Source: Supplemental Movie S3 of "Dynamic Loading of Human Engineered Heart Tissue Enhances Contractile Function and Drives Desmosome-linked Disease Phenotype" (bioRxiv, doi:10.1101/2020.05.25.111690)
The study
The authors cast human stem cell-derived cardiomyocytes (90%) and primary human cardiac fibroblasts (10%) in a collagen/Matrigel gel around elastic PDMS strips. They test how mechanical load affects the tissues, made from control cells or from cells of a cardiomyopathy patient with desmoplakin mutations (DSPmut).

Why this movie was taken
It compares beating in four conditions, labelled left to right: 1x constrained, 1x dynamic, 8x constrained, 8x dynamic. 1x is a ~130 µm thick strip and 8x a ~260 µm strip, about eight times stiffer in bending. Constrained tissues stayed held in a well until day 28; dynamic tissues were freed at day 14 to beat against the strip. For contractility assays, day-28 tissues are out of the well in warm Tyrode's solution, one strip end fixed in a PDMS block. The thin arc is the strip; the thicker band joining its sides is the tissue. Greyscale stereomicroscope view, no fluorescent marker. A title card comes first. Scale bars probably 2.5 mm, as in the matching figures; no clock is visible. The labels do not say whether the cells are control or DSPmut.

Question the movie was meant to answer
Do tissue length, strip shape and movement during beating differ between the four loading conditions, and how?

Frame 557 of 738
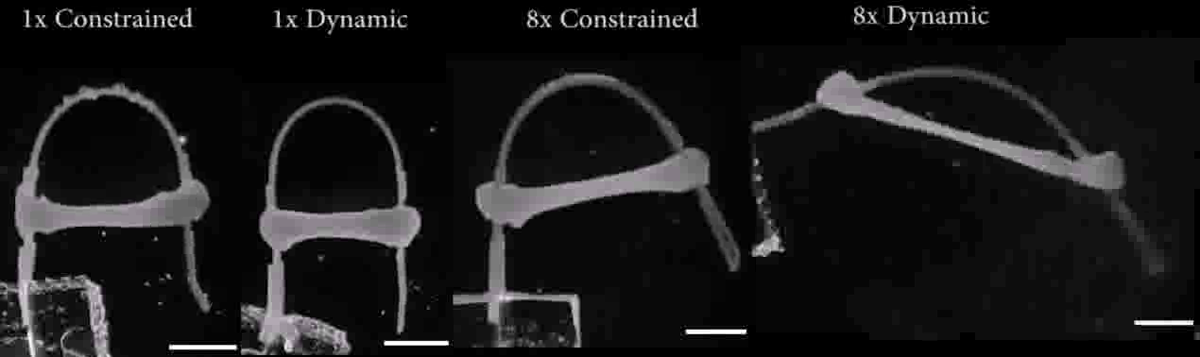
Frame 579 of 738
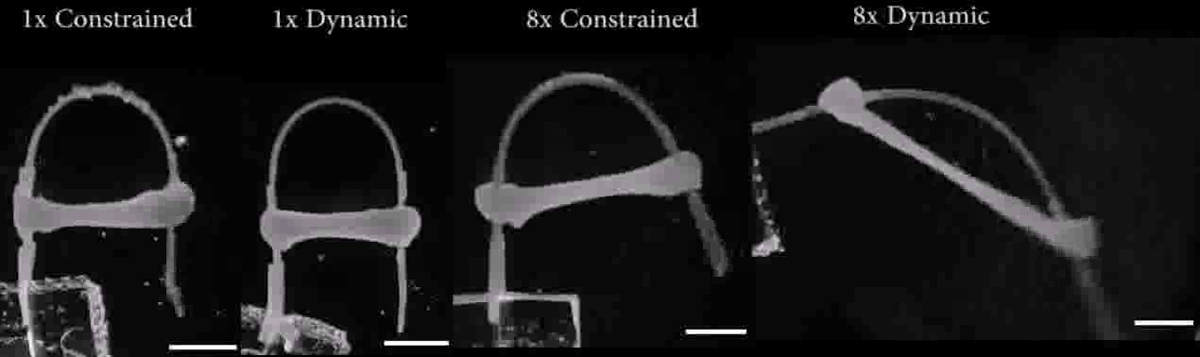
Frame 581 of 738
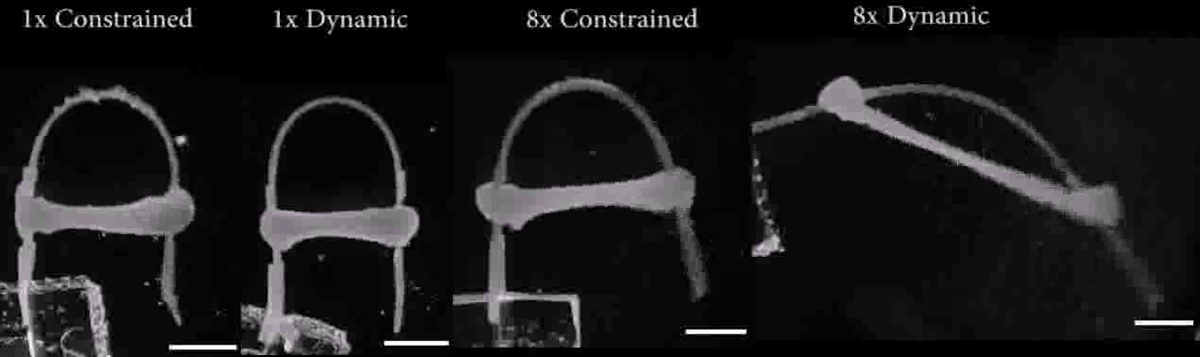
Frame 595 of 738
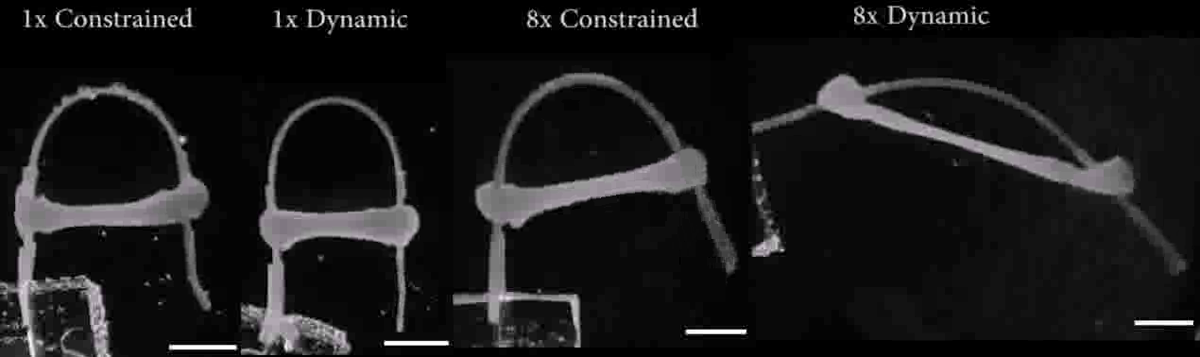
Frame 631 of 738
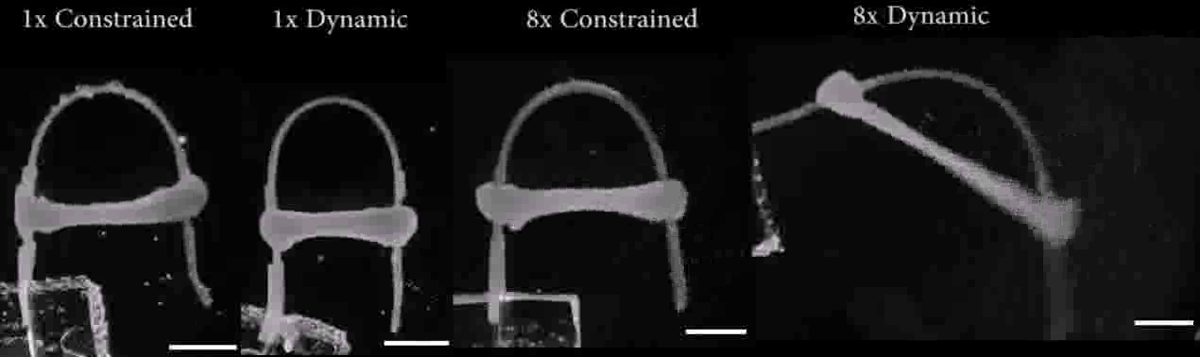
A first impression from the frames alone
The strip may act like a buckled, nearly constant-force load, so the 8x dynamic tissue's longer rest and larger beat need not mean much lower tone or a stronger twitch. Seen: the strip length between collars looks similar in all four panels (very roughly 12-13 mm by their own bars), while the muscle span differs from about 5 to 12 mm. The 8x dynamic strip is only shallowly bent at rest. Established: a straight elastic strip whose ends are pulled together behaves as a buckled beam. A shallow bow already needs close to the full Euler buckling force, and force rises only slowly with more bending. Inference: the two 8x tissues may differ in resting tension far less than their shapes suggest. A modest twitch force could cause a large excursion in 8x dynamic, because its strip sits on the soft part of the force-length curve. That weakens the earlier reading that the flatter strip means much less tension. The 1x and 8x scales would still differ by about eightfold. Off-axis attachment, a pre-curved strip or unequal strip lengths would change the result.

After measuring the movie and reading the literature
Strips pull with nearly constant, buckled-beam force
The elastic strip pulls on the heart tissue almost like a constant-force spring, so the much flatter strip at rest probably means only about a quarter less pull; whether the larger beat needs a stronger twitch is likely but not proved by the movie, and the authors already plotted and used this force curve.

The unloaded shape of the strips is not shown, so the movie alone cannot fix their tension. What follows assumes they start flat, as the authors' own model does.

A silicone strip bent by a beating tissue can act in two ways. If it is an ordinary spring, a flat strip means a slack tissue. If it is a buckled beam, even a shallow bow needs nearly the full threshold force. The first reader proposed the second, and that is right.

I traced the strip in about 90 frames per panel and fitted a straight elastic strip pulled along the tissue axis. Good fits came from 87, 89, 90 and 74 of 90 frames. Strip lengths were similar, about 12.7 to 14.3 mm, while resting spans ran from 5.0 to 13.2 mm. All four tissues work between about 1.04 and 1.49 times the Euler force. The control 8x dynamic tissue in movie S4 gives 1.05 to 1.15. Movie S1 was inconclusive.

The consequences divide. At rest, the 8x dynamic strip has 60% less apex curvature than the 8x constrained strip but about 26% less tension, or 20-28% across trimming and axis tests. A flat strip therefore need not mean much lower tone. For the beat, tension rose by 0.0141-0.0145 in 3 of 3 8x dynamic beats and 0.0072-0.0079 in 4 of 4 8x constrained beats. That is a twitch about 1.9 times stronger for a 2.4-fold larger excursion.

Three results weaken this. Holding strip length fixed gives 1.5. Trimming 20% from each end gives about 1.1. Reverse pre-curvature of about 0.05 per mm makes the twitches roughly equal, and full-arc fits with free pre-curvature lean that way, though the values are unstable and change sign with trimming. A stronger twitch is thus likely in these two tissues, about 65%, but the reader's caution is not refuted.

The paper already contains the physics. Figure 1E plots a steep threshold near 12.6 mm and a slow rise, with transducer points on the slow part. Movie S2 shows 0 mN when straight, then 0.260 to 0.443 mN. The authors convert length to force with these nonlinear tables and divide by cross-section. They report higher resting stress and nearly four-fold twitch stress in 8x dynamic tissue. The concern applies to reading tension by eye, not to their analysis.

One point remains, as inference only. The 8x dynamic waist is thinner, an area factor of 2.1-2.3, so thinness may contribute as much as force. Figure S9, whose image was unavailable, may already show it.

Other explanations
1. Near-linear spring from zero (flat strip = little tension). Against: Fig. 1E, S2, transducer data. About 3%.
2. Pre-curved strip. Equal twitch needs only about -0.05 per mm in both 8x strips. Measurements that favour it: full-arc free fits prefer -0.065 (8xC rest), -0.15 (8xD rest) and -0.09 (8xD peak), with lower residual. Against: the same strip should keep one value, yet with ends trimmed by 10% it becomes +0.01 in 8xC and jumps from -0.15 to +0.17 between 8xD rest and peak, with almost equal residuals. So it is not identified, and straight tissue-sleeved ends may mimic it. Free-leg curvature was unusable. The authors model the strip as flat. About 20% that it is large enough to equalise or reverse the twitch order.
3. Eccentric pull at the collars rounds the knee. For: fitted 8xD length drifts from 14.3 to 13.2 mm. It would make force rise faster near rest. About 60%, compatible with the main explanation.
4. Strip thickness or modulus differs between the two 8x samples: unmeasured; B scales as thickness cubed. Strip lengths differ by at most about 12%. Published mean moduli are 1.59 (1x) and 1.89 MPa (8x). About 15% that this matters to the rank order.

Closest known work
Nearest: the source preprint (opened): same strips, force curve and conversion. Left as new: only the buckled-beam wording and the per-tissue shape fit.
PMC6620298 (opened at passages): cell-laden microbeams buckle under their own cells' force; Euler-Bernoulli theory predicts wavelength and a critical force. Same physics; there the living beam buckles in a gel, here a silicone strip loads a muscle.
PMC12713643 (opened at passages): review describing the published version as free-ended v anchored constructs; no strip force-length discussion in those passages.
Abstract only: PMC5066484 (Euler buckling and root force), PMC3505530 (raised afterload by braced posts), PMC10781293 (buckled beam, quasi-zero stiffness).

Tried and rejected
Free-leg curvature as a test of pre-curvature: tip and blur dominate. Free pre-curvature fits: unstable, 8xD length ran to 18 mm and values changed sign with trimming. First 8xD frame 641 fit was corrupted by a speck (rms 0.18), then fixed. First S1/S4 run failed through a coding error, rerun. S2 forces are about half or less of Fig. 1D at similar shapes (0.443 v 0.861 mN at tight bends), unexplained; only curve shape used. Supplementary file images not viewable.

